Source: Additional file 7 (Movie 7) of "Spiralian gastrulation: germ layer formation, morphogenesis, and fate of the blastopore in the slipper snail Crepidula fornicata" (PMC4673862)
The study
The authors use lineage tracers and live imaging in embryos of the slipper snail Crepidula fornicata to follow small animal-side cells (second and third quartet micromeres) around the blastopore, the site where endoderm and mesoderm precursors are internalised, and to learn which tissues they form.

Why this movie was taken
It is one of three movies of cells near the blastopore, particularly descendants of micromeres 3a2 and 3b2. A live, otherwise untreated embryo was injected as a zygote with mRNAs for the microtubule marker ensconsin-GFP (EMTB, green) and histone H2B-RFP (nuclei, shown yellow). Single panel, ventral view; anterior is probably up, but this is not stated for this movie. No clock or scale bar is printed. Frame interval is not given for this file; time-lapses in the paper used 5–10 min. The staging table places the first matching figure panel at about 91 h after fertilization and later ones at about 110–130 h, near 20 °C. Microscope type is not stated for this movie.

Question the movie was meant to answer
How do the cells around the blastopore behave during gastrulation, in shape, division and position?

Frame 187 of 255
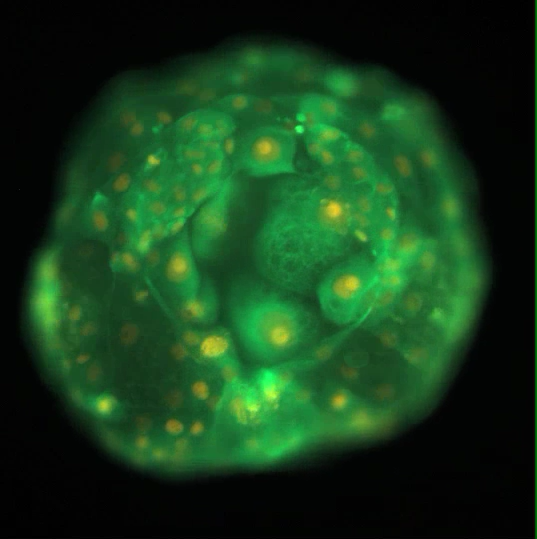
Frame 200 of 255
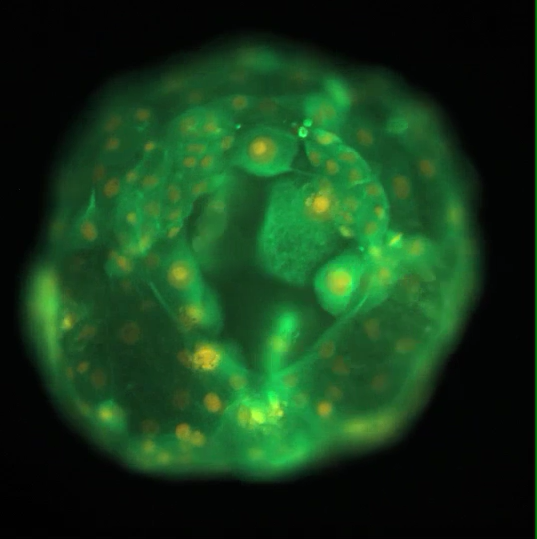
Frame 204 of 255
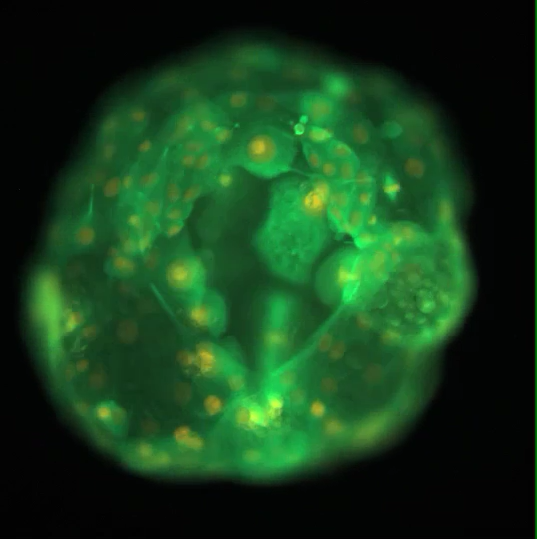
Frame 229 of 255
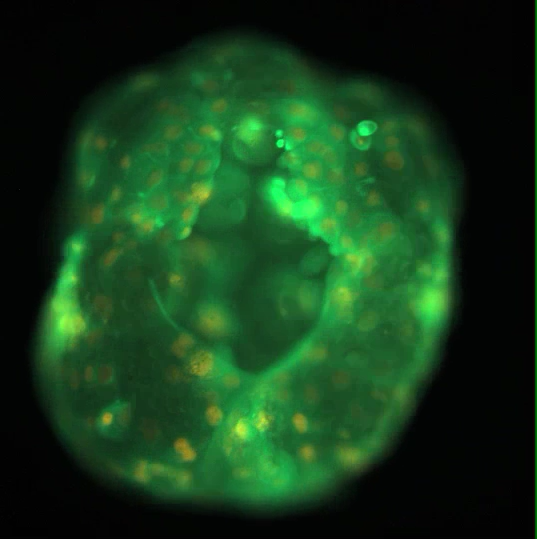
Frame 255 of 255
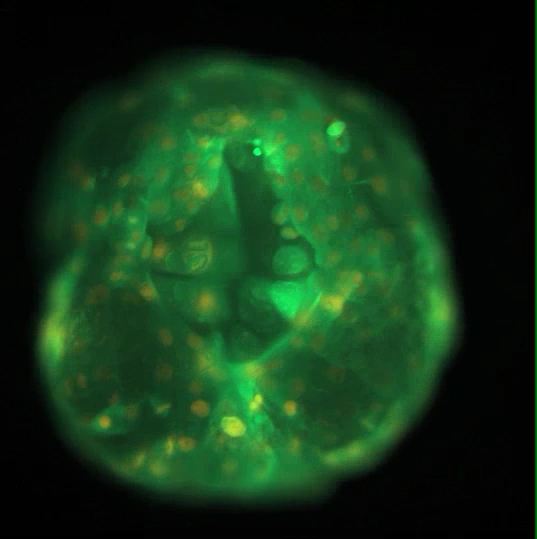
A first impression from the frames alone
A one-sided row of bright rounded lip cells forms and then partly disappears: a candidate internalisation event. Frames: a small bright round body stands at the edge at 225, intense profiles at 229, and a bead-like row at 233–247. By 255 the upper beads are fewer and less prominent. The left lip has no comparable row. The notes attribute part of the 229 brightness to the last yolky spindle. Established knowledge: ectomesoderm from third-quartet cells must move inside near this lip. Inference: the beads could be cells rolling in or ingressing, though a mitotic round followed by flattening is equally open. The right-sided timing would then be a left-right asymmetry or a tilt effect.

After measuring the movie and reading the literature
Rounded lip cells beside a dividing yolk cell
In one snail embryo a row of bright beads on one rim of the gastrulation opening appears as a large yolk cell just beneath it divides; at least one bead is a rounded rim cell of the kind the authors already describe moving inside, and it dims without being seen to leave.

Two things could not be tested here: which lineage the beads belong to, and whether they move inward. The movie has no lineage dye and no depth.

The opening of the snail embryo is lined at the front by small cells that must move inside to make ectomesoderm. The first reader saw a one-sided row of bright beads on the viewer's right rim at frames 225-247, partly gone by 255. The row is real in this one embryo: rounded profiles face the slit at 231-249 while the left edge is smooth, and rim green is 169 on the right against 125 on the left at frame 240.

Its start is tied to a neighbouring yolk cell. That cell's nuclear signal falls from 73.8 to 34.8 between 225 and 228 as very bright pixels rise to 1,037. I tracked seven yolky nuclei; one track failed. All six others lost nuclear signal, but only two of six gave a strong prompt flash and two gave none above threshold. The upper-right flash is also the largest and outlasts the upper-left one, so the yolk cell does not account for all of it. The upper-left division was followed by no bead row.

Of three beads tracked, one has a rim-cell nucleus followed from before the flash to the last frame with no division seen. One has a nucleus traced safely only from 232, and one is ambiguous and may be a yolk-cell product. Around the first, green falls from 251 to 146 but the nucleus stays. The right rim meanwhile shifts 8-9 pixels and loses sharpness, while the left does not. Sinking, tilt and focus remain open; completed ingression is not shown.

The one-sidedness appears in 0 of 4 other movies. Rounded cells line both sides in Movies 4 and 8, and the evidence in Movies 3 and 6 is partial. A smooth yolk cell covers the left rim here.

The paper already reports that 3a2 and 3b2 cells round up, roll in and are covered by sister cells, citing this movie, and that yolk cells divide from about 99 hours. Fig. 9 and its larger copy, Figure S9, outline only the left clone and skip this interval. Fig. 7 places 3a on the viewer's right, so the rim beads are probably 3a2 progeny, by inference.

I conclude that this is mostly the authors' known event, seen together with a nearby division. That the division causes the row is untested and weakly supported.

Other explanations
(a) Lip-cell mitosis: about 10% as the main cause. The upper bead shows no plate or split in about 30 frames, but the small lower bead's nucleus may split at 230-232 and the middle has a streak at 232-233. (b) Yolky-cell products beneath the rim: about 35% for the middle bead, about 10% for the whole row; mottled chromatin appears where the yolk cell's was, and the large oval body below lacks a clear nucleus, but the upper nucleus predates the event. (c) Completed ingression of upper beads by 255: about 10%; the upper nucleus stays in view, the middle bead's does fade. (d) True left-right difference: about 5%; 0 of 4 other movies show a right-only row, in Movie 3 the brighter late rim is the left, and here a smooth yolky cell lies over the left lip. (e) Bleaching or display alone: <5%; 8% whole-frame fall against 42% at the upper bead.

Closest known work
PMC4673862 (opened; nearest, and the only paper opened): the same embryo, reporting rounding and collective inward rolling of 3a2/3b2 cells, and yolk-cell division. Left over: a description of one right-lip interval that its figure skips, in 1 embryo. Seen in searches only, not opened: PMC9923484 (Lottia goshimai mesoderm), PMC5603038 (Crepidula first-quartet fates), PMC5104510 (spiralian left-right asymmetry). Searches: checks.

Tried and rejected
Completed ingression of the upper bead: its nucleus persists. Mitosis of the upper bead: no plate. Recurrent right-sided row: 0 of 4 movies. Edge roughness: failed on the left. The claim that every yolk-cell division flashes strongly: rejected, 2 of 6. Splice or bleaching in this window: excluded as main causes.

